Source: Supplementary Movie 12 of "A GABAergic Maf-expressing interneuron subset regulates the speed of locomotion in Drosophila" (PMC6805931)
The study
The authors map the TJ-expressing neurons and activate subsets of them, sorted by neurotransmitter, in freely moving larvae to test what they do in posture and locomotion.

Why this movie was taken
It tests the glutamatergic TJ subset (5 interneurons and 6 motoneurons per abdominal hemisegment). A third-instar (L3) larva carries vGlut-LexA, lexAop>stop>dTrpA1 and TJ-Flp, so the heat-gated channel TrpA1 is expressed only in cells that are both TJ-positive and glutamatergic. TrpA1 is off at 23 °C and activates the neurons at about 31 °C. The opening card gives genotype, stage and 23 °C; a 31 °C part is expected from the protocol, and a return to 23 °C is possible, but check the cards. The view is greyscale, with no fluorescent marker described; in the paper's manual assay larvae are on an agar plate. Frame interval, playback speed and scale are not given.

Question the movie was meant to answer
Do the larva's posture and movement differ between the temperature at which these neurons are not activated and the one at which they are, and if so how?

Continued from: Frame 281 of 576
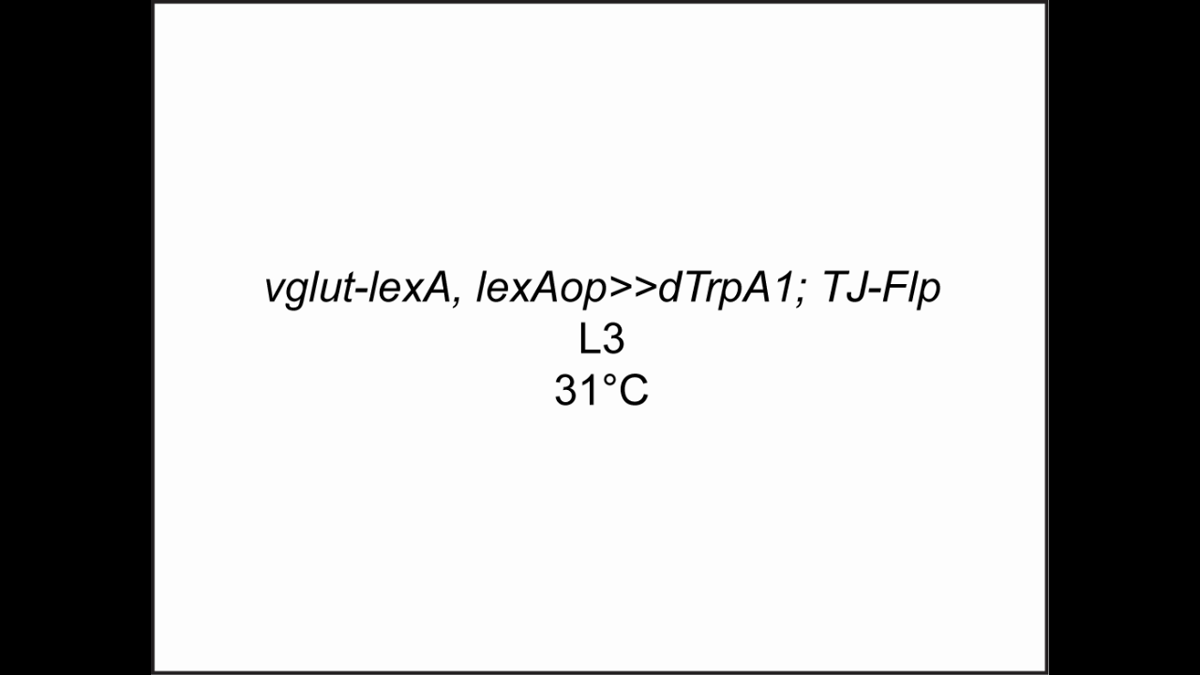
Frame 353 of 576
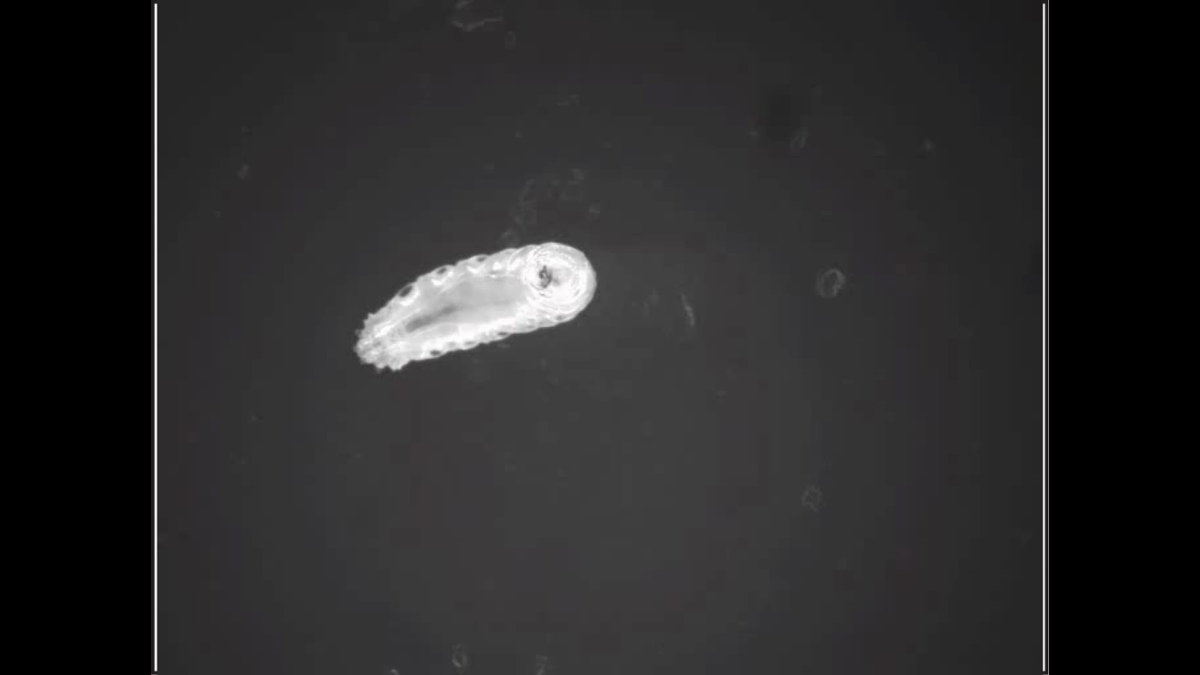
At 31 °C, with TrpA1 expected to be open, the larva holds its front end in a posture not seen in the baseline. The head is no longer a pointed or blunt cone. The dark feeding skeleton, which marks this as probably the head, sits inside concentric rings of cuticle within a broad, rounded front. The head and thorax are therefore most likely tipped up toward the viewer, perhaps with some inward telescoping.

The outline is about a quarter shorter than the crawling larva's, but the folds along the abdominal flanks are spaced about as widely as in relaxed segments at baseline, roughly 1.5 to 2 times the spacing of segments in mid-contraction. This argues against tonic shortening of every abdominal segment. Strong contraction is more likely confined to the front, where activated TJ motoneurons, or interneurons acting on other motoneurons, could raise it. The body shows little sideways bend, so any extra drive is roughly equal on left and right.

Because the movie cut straight to this view, a brief head lift or a passing contraction remains possible. Only persistence of the posture, with no travelling wave, would indicate tonic contraction.

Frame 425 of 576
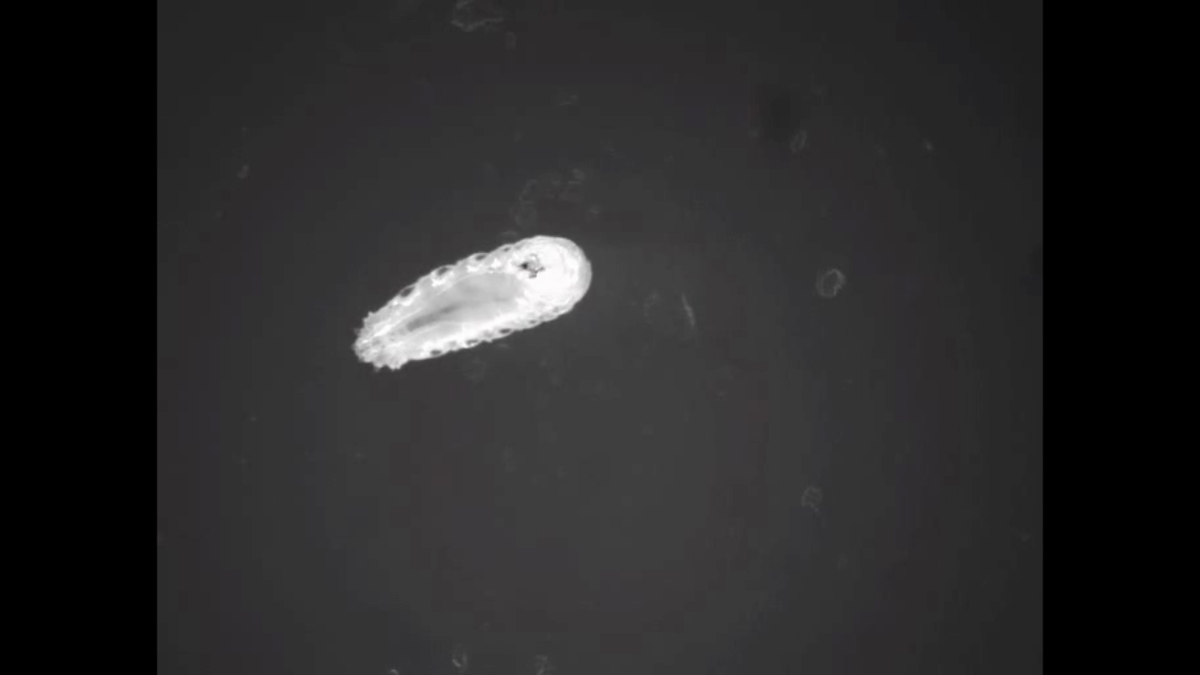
With the glutamatergic TJ neurons expected to be active, the larva keeps its curled, rounded front and stops crawling. The tail stays put, the flank folds keep their places and length changes by only a few percent, over a span that held nearly four strides at baseline (if playback speed is the same). No wave appears, so a passing contraction is now unlikely.

The head itself still moves: the feeding skeleton first stays within the rings, then tilts toward one flank and slightly tailward, ending behind the rounded front edge. This favours a front curled up and back over the body rather than simple telescoping. Paired bright lines converging at the tail may be the dorsal tracheae; if so, the curl is dorsal.

Sustained drive to muscles on that side, from TJ motoneurons or through TJ interneurons, could hold the bend, while shared activation across segments blocks the wave's sequence. The remaining head movement shows the animal is not fully paralysed.

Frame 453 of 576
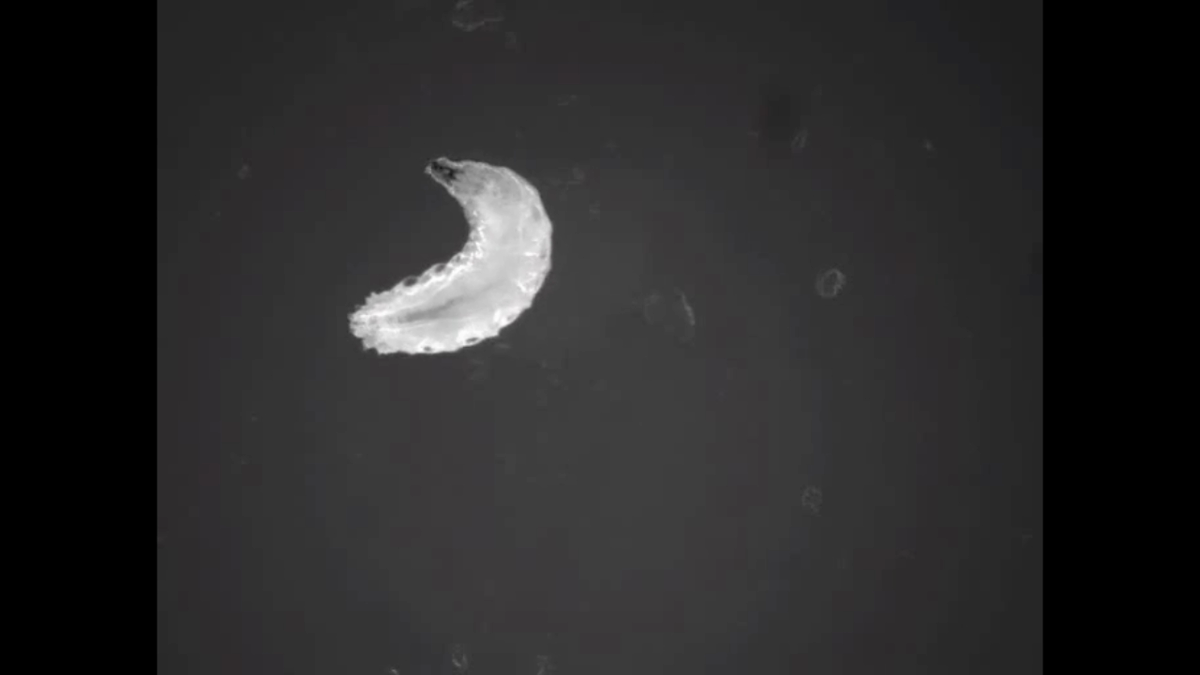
The larva drops its raised front sideways and holds a C-shaped bend, still without crawling. The head tip first emerges over one flank, then the head and thorax swing out quickly and reappear as a long, pointed cone. A front that was lifted and curled, rather than drawn in, explains this: it looked short because it was foreshortened.

The cuticle folds crowd along the inside of the bend while the outer wall is stretched, so muscles on the inner side are probably shortened more than their opposite partners. The abdomen's central structures stay in much the same orientation, so the rear has not visibly rolled, but the front may be twisted; whether the bend is purely lateral is unclear. Afterwards the head only sways slightly, the bend creeps tailward and the tail shifts a little sideways in place. No contraction wave follows.

The posture is therefore not locked in one direction: coactivated TJ neurons may bias bending while preventing propulsion, and the direction may depend on ongoing head movement or loss of balance.

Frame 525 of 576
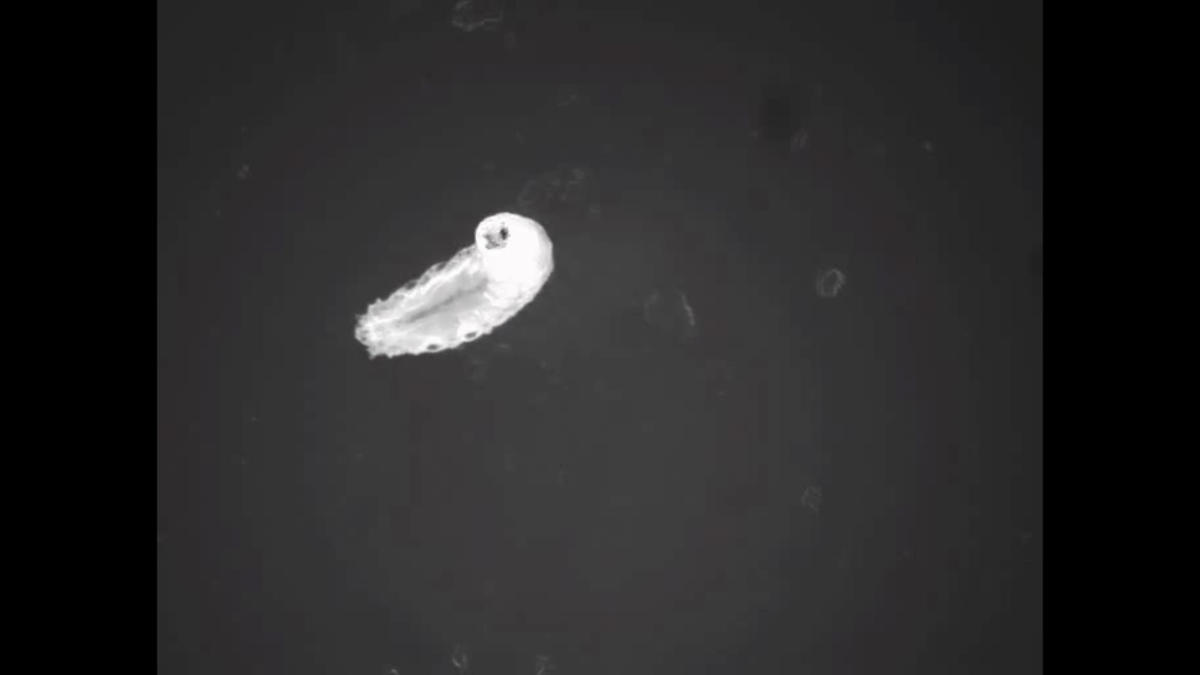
The larva lifts its front back up and curls it over its upper surface, so the curl keeps returning while crawling stays blocked. After a slow start, with folds gathering behind the head, the front rears up and foreshortens. The feeding skeleton then lies over the abdomen, pointing tailward. Next the head swings out over the opposite flank, sweeps back to the first side, and ends curled up again.

The abdomen and tail barely move throughout, in a span that held nearly four baseline strides (at equal playback speed), and no wave appears. The C-bend in my last note was therefore probably one phase of these excursions rather than a separate posture.

Recurrent curling fits sustained drive to upper-side muscles, dorsal if the paired tail lines are tracheae, from TJ motoneurons directly or through TJ interneurons. The swings to both sides suggest that left-right control of the head and thorax still works on top of that bias, perhaps as attempts to right or reorient the body.

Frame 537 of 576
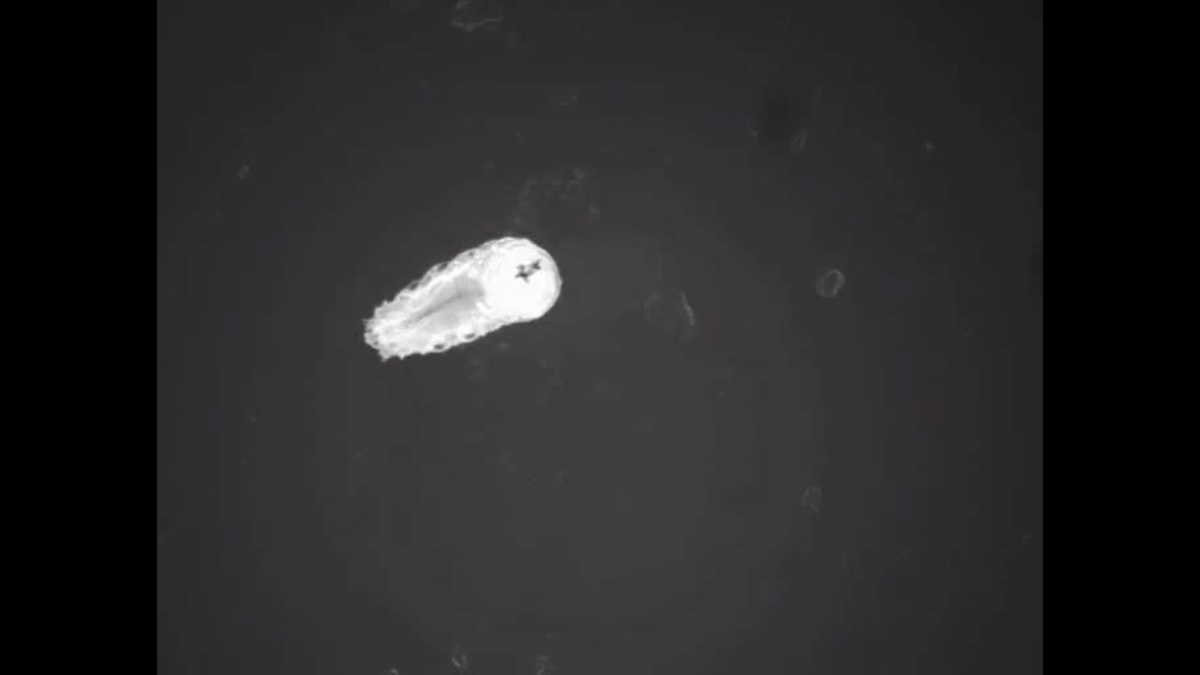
The larva keeps its front lifted and curled, but its head tip is still active. Twice the tip narrows and pushes out over one flank with the feeding skeleton, drawing back into the rounded front in between. The second push comes about six frames after the first, much quicker than the roughly 18-frame baseline stride (if playback speed is the same). Only the head takes part: the abdominal folds keep their places and no wave follows.

Small head and mouthpart muscles are therefore probably still alternating between protraction and retraction. In isolated larval nervous systems, the rhythms for head tilting and mouth hooks come from the subesophageal zone and persist without the nerve cord [PMC4529123]. This may be probing or a search for grip with the mouth hooks, which find no substrate while the head is raised.

The head then swings quickly back to the midline and faces upward, while the whole body shifts a few percent of its length, probably as a passive reaction. A single midline pose cannot show whether the curl is being held symmetrically or the head is only passing through.

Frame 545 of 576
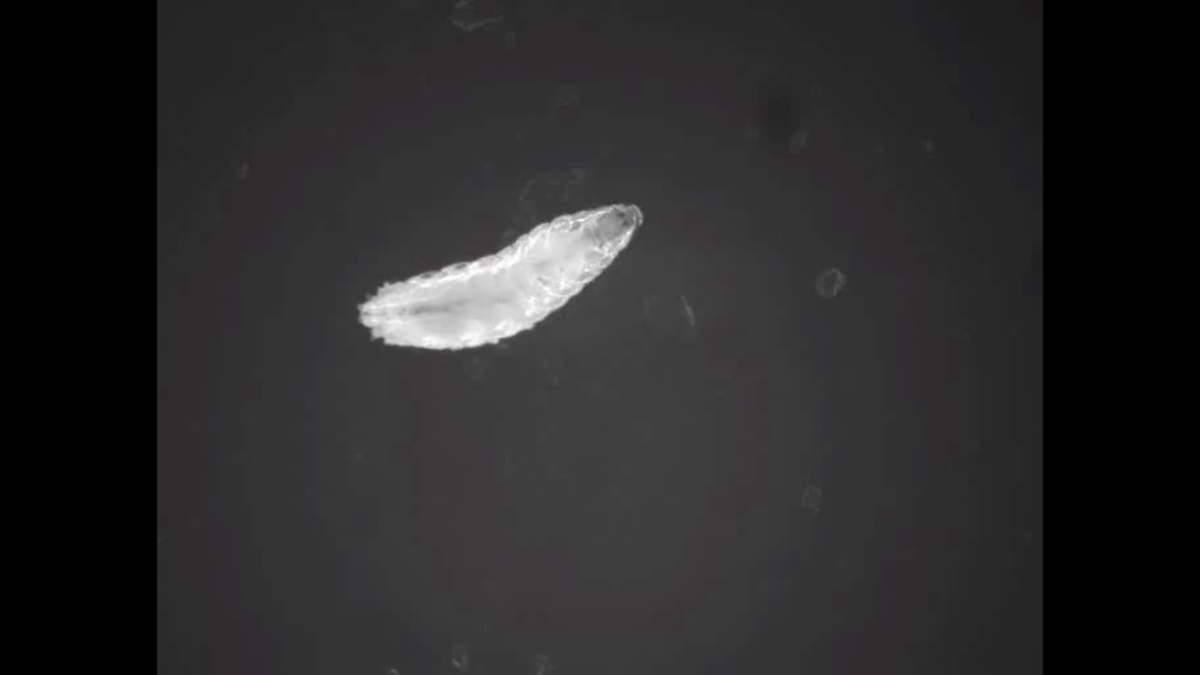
The larva suddenly uncurls and lays its front out almost straight, so even with the glutamatergic TJ neurons expected to be active, the dorsal-type curl can be released. Within about one frame the raised head swings from the midline down past the opposite flank and shoots out as a narrow cone. The front then settles flat, and the body looks about 50% longer, mostly because foreshortening is lost.

The muscles holding the curl have probably relaxed or been overcome by their antagonists, with internal pressure extending the head. In other larvae that rear up, a symmetrical thoracic contraction raises the front, and its relaxation lets the front drop back to the substrate [PMC4446794]; the same release may be acting here. Next the head and thorax sweep to one side and stay there while the abdomen pivots into a new line, giving a shallow bend. The tail gains no ground and no wave follows. The near-normal posture has so far lasted much less than one baseline stride, so it is too early to say whether crawling remains blocked without the curl.

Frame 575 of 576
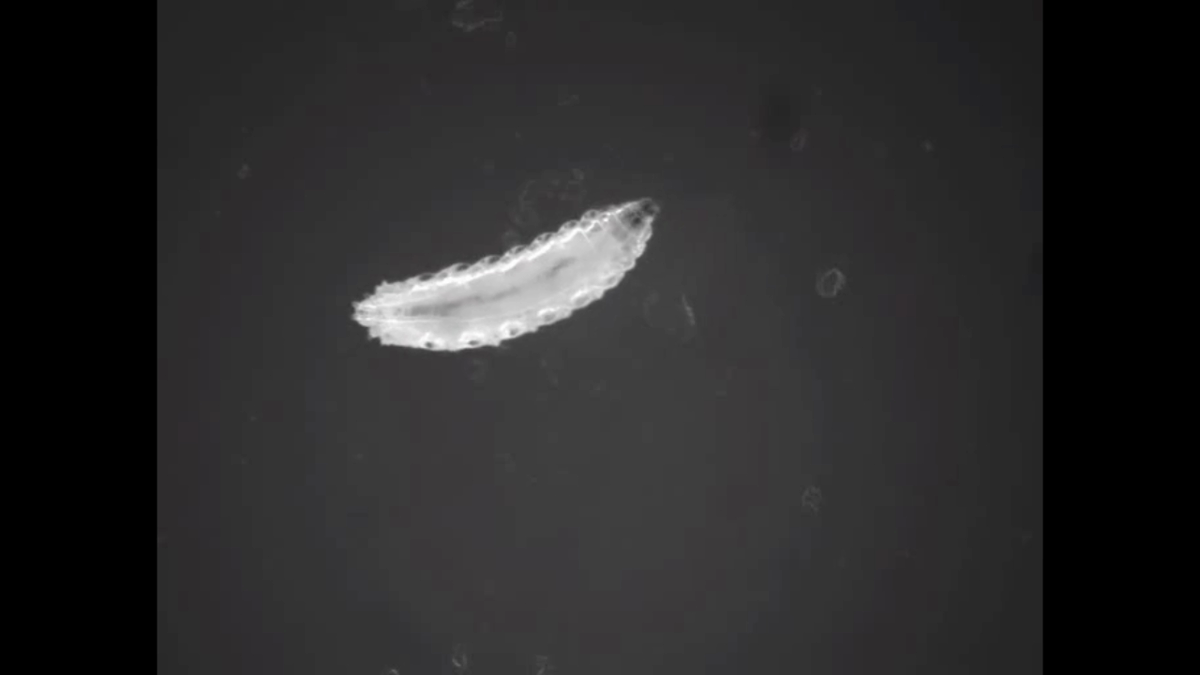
The larva stays uncurled but still does not crawl, so with the glutamatergic TJ neurons expected to be active, the loss of propulsion outlasts the curl. The bend behind the thorax smooths into a shallow arc as its crowded folds spread into evenly spaced bulges. The body lengthens by about a tenth, probably as anterior muscles relax and internal pressure re-extends the segments, then gives back roughly half of that. Meanwhile the head tip keeps probing: it pushes out as a narrow point and draws back three times about five frames apart, stays mostly withdrawn for a while, then pushes out again. The pace resembles the pushes made while curled, so the small head and mouthpart muscles remain active although the body wall makes no stride.

The tail gains no ground, and no band of folds travels forward in a span of more than one and a half baseline strides (at equal playback speed). Excess glutamatergic interneuron output may be inhibiting or mistiming the wave; activating one glutamatergic premotor class stops peristalsis in other larvae [PMC4559423]. Balanced motoneuron drive could also hold the body still.

The movie ends without a shown return to 23 °C. It contrasts rhythmic crawling with intermittent curling and stalled locomotion, but cannot by itself exclude a heat effect or separate interneurons from motoneurons.

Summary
In a crawling larva, the nerve cord recruits segmental motoneurons from tail to head, and internal pressure re-extends each segment as its muscles relax. At 23 °C (frames 71–273), with TrpA1 expected to be closed, the larva made regular forward strides about 18 frames apart, each gaining roughly 20% of body length. Crowded folds travelled from rear to thorax (clear by frame 175), head and tail advanced almost together, and brief left-right imbalances steered the body without stopping it.

The 31 °C card appears by frame 281. TrpA1 should now depolarise the glutamatergic TJ interneurons and motoneurons together. From frame 353 the larva held its front lifted and curled back over its upper surface, with abdominal segments near their relaxed spacing. It swung into a C-bend (by frame 453), curled again (by 525), made quick head-tip pushes (525–537), then uncurled (537–545). The tail stayed almost in place throughout, and no contraction wave appeared, even after the body straightened (545–575), although the head tip kept pushing out.

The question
Yes, posture and movement differ: at 23 °C the larva crawls in rhythmic strides with brief, shallow bends (frames 71–273), whereas at 31 °C it stops crawling and repeatedly curls its front, probably dorsally, with swings to both sides (353–537). The curl is intermittent, and the stall persists after it is released (545–575).

This movie alone answers only partly whether the neurons cause it: the cut hides the onset, no return to 23 °C is shown, and it may not be the same animal. The paper's control larva without the LexA driver (Supplementary Movie 14) helps: at 31 °C it keeps crawling, with strides about 13 frames apart instead of about 20 and no curling in the frames checked. Heat alone is therefore an unlikely cause. Interneuron and motoneuron effects cannot be separated here. In the paper's TJ motoneuron movie (Supplementary Movie 6), a first-instar larva travels at 31 °C about as fast as at 23 °C, which hints that interneurons matter for the stall, but stage and driver differ. The dorsal direction is inferred from probable tracheae.

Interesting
1. The stall outlasts the curl (545–575). Propulsion may be blocked by central inhibition or mistiming rather than by posture alone; activating a glutamatergic premotor class stops peristalsis and relaxes the body in other larvae (PMC4559423). Confidence is moderate to low, because the straight period spans under two baseline strides. The stall may also be episodic: two larvae of this subset tracked in Supplementary Movie 13 stay nearly in place for much of the first half and then move on. Longer recordings, activation of TJ interneurons without motoneurons, and calcium imaging of waves in isolated nerve cords would test this.

2. The head keeps pushing out and swinging while the abdomen makes no wave (425–575), with pushes about five or six frames apart both curled and straight. Head-tilt and mouth-hook rhythms come from the subesophageal zone (PMC4529123) and turning asymmetry from thoracic segments (PMC4446794), so these circuits may be spared, or the larva may be seeking grip. The dissociation is clear; its cause is uncertain. Mapping TrpA1 expression, restricting it to the abdomen, and recording head and abdominal muscles together would help.

3. The front curls while the rear stays nearly flat and unshortened, although every abdominal segment has these neurons. Anterior muscles may receive more drive, or the rear may simply be held by the substrate. Symmetrical thoracic contraction raises the front in other larvae (PMC4446794). Confidence is low. Side-view imaging of muscle calcium on high- and low-adhesion surfaces would distinguish these.

